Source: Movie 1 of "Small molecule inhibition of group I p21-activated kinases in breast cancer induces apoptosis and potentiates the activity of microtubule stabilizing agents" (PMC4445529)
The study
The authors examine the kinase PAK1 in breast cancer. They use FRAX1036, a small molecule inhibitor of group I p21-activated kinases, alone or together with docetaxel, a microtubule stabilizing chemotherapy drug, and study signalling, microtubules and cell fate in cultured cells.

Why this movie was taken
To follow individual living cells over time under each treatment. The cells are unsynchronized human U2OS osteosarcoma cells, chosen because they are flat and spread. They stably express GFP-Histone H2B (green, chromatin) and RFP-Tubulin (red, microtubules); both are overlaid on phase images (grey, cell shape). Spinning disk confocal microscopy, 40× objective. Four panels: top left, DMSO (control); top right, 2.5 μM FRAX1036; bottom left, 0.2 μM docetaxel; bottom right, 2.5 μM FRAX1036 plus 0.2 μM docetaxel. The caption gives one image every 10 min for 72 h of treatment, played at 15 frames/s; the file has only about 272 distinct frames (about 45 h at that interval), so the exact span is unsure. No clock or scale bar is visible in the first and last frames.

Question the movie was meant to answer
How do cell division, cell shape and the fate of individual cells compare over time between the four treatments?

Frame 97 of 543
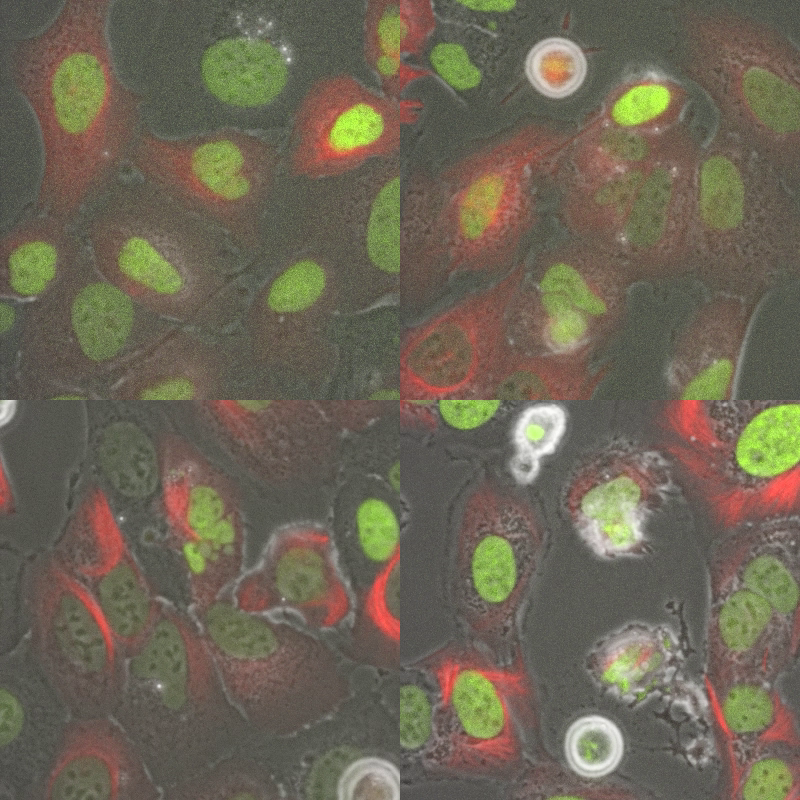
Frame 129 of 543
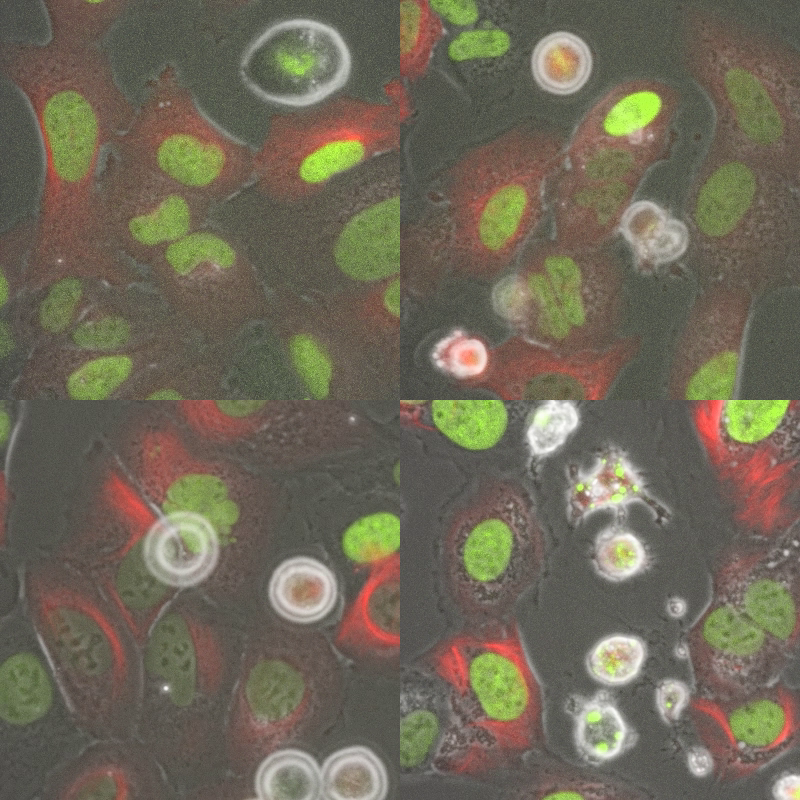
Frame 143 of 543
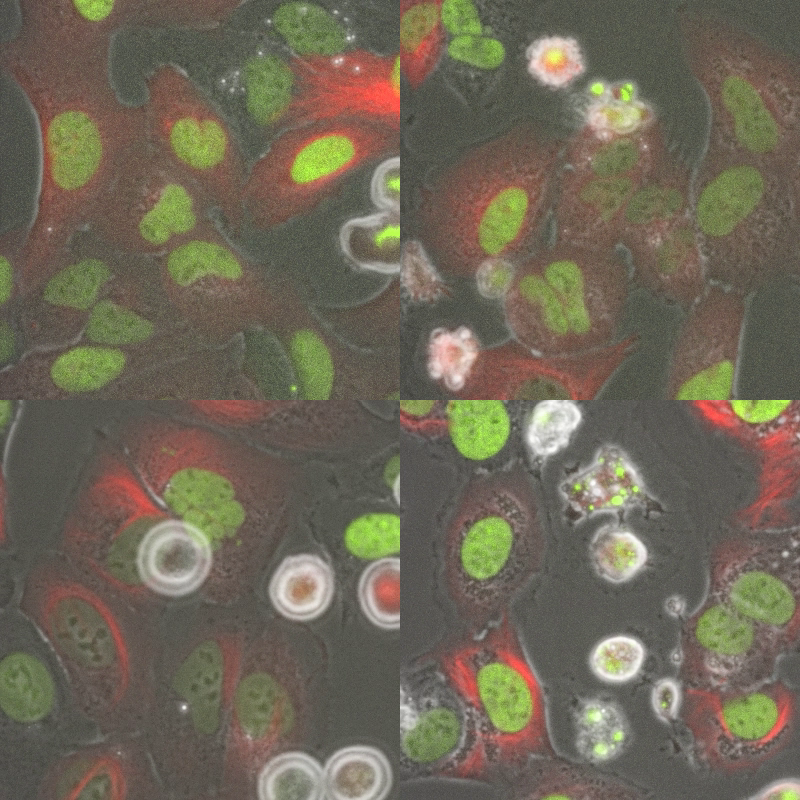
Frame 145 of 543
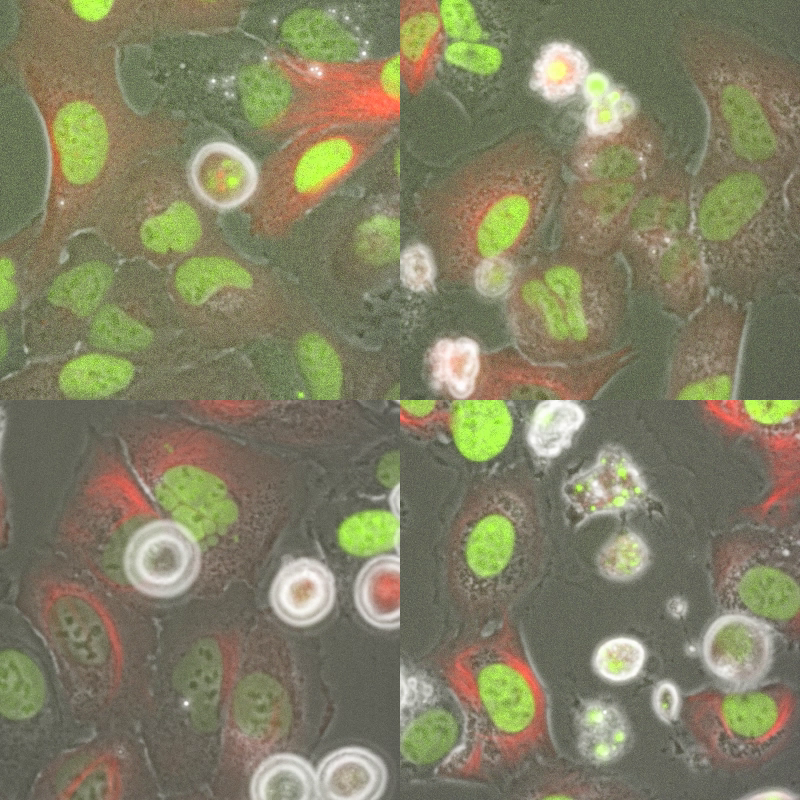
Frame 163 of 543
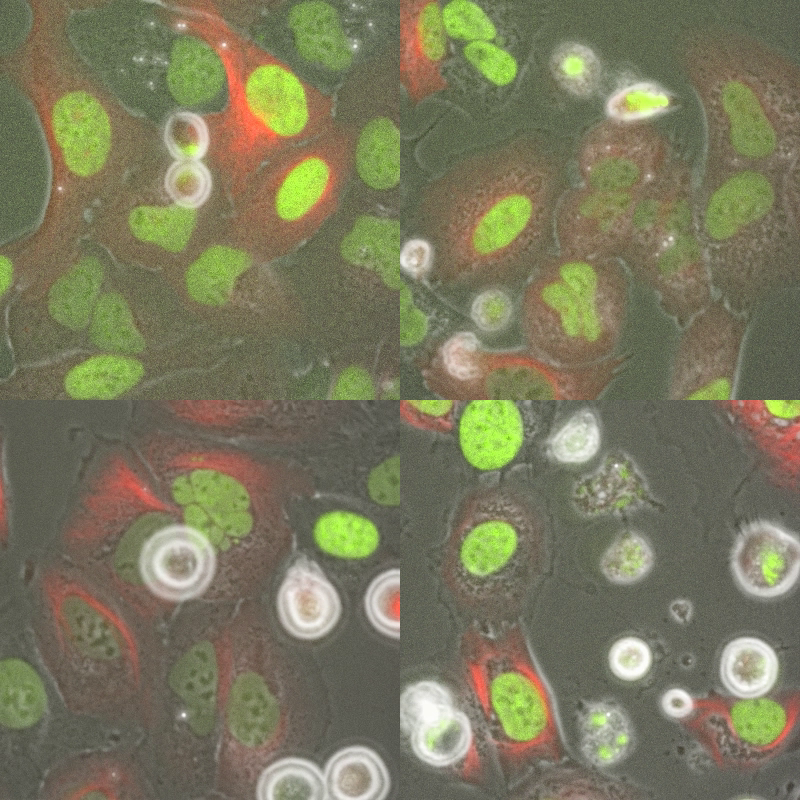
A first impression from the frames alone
One slipped cell survives about 60 h while its nuclear lobes enlarge and its H2B signal rises well above nearby interphase nuclei. Seen: at frames 93-109 the fragmented nucleus is only moderately brighter than its neighbours. By about 321-543 it is near the top of the display range. Its main lobes look larger and fewer, and dim nuclei beside it do not brighten in parallel. A selective rise argues against a panel-wide brightness change. Established: slipped tetraploid cells can sometimes re-enter S phase, and histone supply is coupled to DNA replication, although a constitutive H2B reporter can also accumulate without replication. Inference: the cell may be endoreplicating and its micronuclei merging or sorting into larger nuclei, which would make it a drug-tolerant polyploid survivor. Thickening of the cell and simple reporter accumulation are the main alternatives.

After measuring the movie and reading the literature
Drug-surviving cell's fragmented nucleus grows and brightens
One cancer cell that escaped a docetaxel-blocked division stays alive for about 60 hours while its cluster of nuclear pieces becomes several-fold brighter and, late on, larger; some cells that never escaped division also brighten, so the movie cannot tell whether this cell copied its DNA.

Whether this cell copied its DNA cannot be tested here: there is no replication marker and no raw z-stack. What can be checked is the description, and it holds for one cell.

Docetaxel holds dividing cells in mitosis; some slip out undivided with their chromosomes packed into several small nuclei. The file repeats every fifth frame, leaving 438 images or 73 h. The cell appears rounded from about 2.5 to 11 h, is flat at frame 86 and lobed by frame 88-93. It is followed without a break to the end, still spread, about 61 h later. Mean H2B signal rises from 60 to about 143, and area x mean about 3.3-fold. Of five slipped docetaxel cells measured, two brighten and three dim ones do not. The claim that lobes become fewer is not established: their arrangement is stable from frame 233.

Brightening alone is not evidence of replication. Among nuclei that had not slipped, tracked for at least 15 h, a rise of 1.5-fold or more occurs in 3 of 3 in the combination panel, 4 of 6 with FRAX1036, 1 of 5 with docetaxel and 0 of 10 in dividing controls. A stable reporter no longer diluted by division would give this pattern (inference). Evidence against that reading: in the same drug four of five do not rise, a display step at frame 145 adds up to about 20% in the two docetaxel panels, the brightest comparison cell narrows before it collapses, and comparison cells may themselves have replicated once.

One feature favours replication. From about 53 to 63-66 h the cluster's area grows by a third and area x mean at least 1.67-fold, then both stop. Mostly unclipped pixels show the same rise and stop, micronucleated neighbours are flat, and edge sharpness barely changes. The length resembles an S phase. Against it, the signal later falls about 7%, part of the jump coincides with the adjacent cell rounding up, and it is a single cell.

The paper says slipped cells 'later died' and plots no other slipped fate; this one is alive at the last frame. It does not report H2B intensity. The stills in Additional file 5 were not available. Endoreplicating paclitaxel survivors are already shown with proper reporters, while paclitaxel alone is said usually to kill slipped cells first. I put reporter build-up at 58% and endoreplication at 35%.

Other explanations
1. Endoreplication after slippage (about 35%). FOR (seen): from about 53 to 63-66 h area rises 33% and area x mean at least 1.67-fold, then both stop; the stop is also seen in mostly unclipped pixels. Two micronucleated neighbours are flat over 51-62 h and edge sharpness hardly changes (0.17 to 0.18). An S-phase-like length is inference. AGAINST: no replication marker; lower-quartile intensity falls about 7% after 67 h, so focus or shape still moves the signal; part of the jump (f440-446, 124 to 134) coincides with the adjacent cell rounding up; no second mitosis seen; n = 1.
2. Thickening or refocusing as whole cause (about 6%). FOR: tubulin-ring signal rises 32 to 63 over 18-53 h, consistent with contraction. AGAINST: in the late jump that ring falls (63 to 55) while nuclear area and H2B rise.
3. Panel-wide display change (about 1% as whole cause): real at f145, but in this panel x0.96-1.22 only.
4. Merging of micronuclei into larger nuclei (separate question): no support after f233; undecided before.

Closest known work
Nearest opened: PMC5177773 (passages). Ovarian cancer cells after 500 nM paclitaxel, H2B time-lapse and FUCCI: survivors block in mitosis, switch to endoreplication and their nuclei grow. Same: rare taxane survivor with growing nucleus. Differs: washout, ovarian line, days to weeks, replication shown. Left as new: only one unproven example in U2OS under continuous docetaxel.
PMC5711930 (passages): HeLa slipping from paclitaxel with an Aurora B inhibitor go G1 to S by FUCCI and endoreduplicate; it cites that with paclitaxel alone most slipped cells die in the next interphase without endoreduplication, which counts against the rival here.
PMC4445529 (source; passages and Fig 4): slippage and later death, no H2B rise.
PMC3277280 (passages): FUCCI endoreplication with etoposide or Cdk4 inhibitor, no taxane slippage.
Abstracts only: PMC7502055, PMC9968706 (micronuclei in H2B-GFP HeLa mostly persist); PMC12316910 (long mitosis triggers p53-dependent G1 arrest), relevant since U2OS is generally taken as p53 wild type (established knowledge).
Searches for H2B-GFP build-up in taxane-arrested cells found no match.

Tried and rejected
Automated lobe counting failed, most frames giving one object (a check crashed). Red channel as unsaturated H2B proxy: confounded by tubulin. Panel-wide medians: too few cells late in drug panels. First/last ratios for edge-entering tracks discarded, recounted without edge tracks. Withdrawn on recheck: that a comparison nucleus gained fourfold at constant area and so more than one S phase could give; after the display step it is about 3.2-fold and the cell narrows. Also withdrawn: that clipping makes the late plateau uninterpretable; unclipped pixels plateau too.

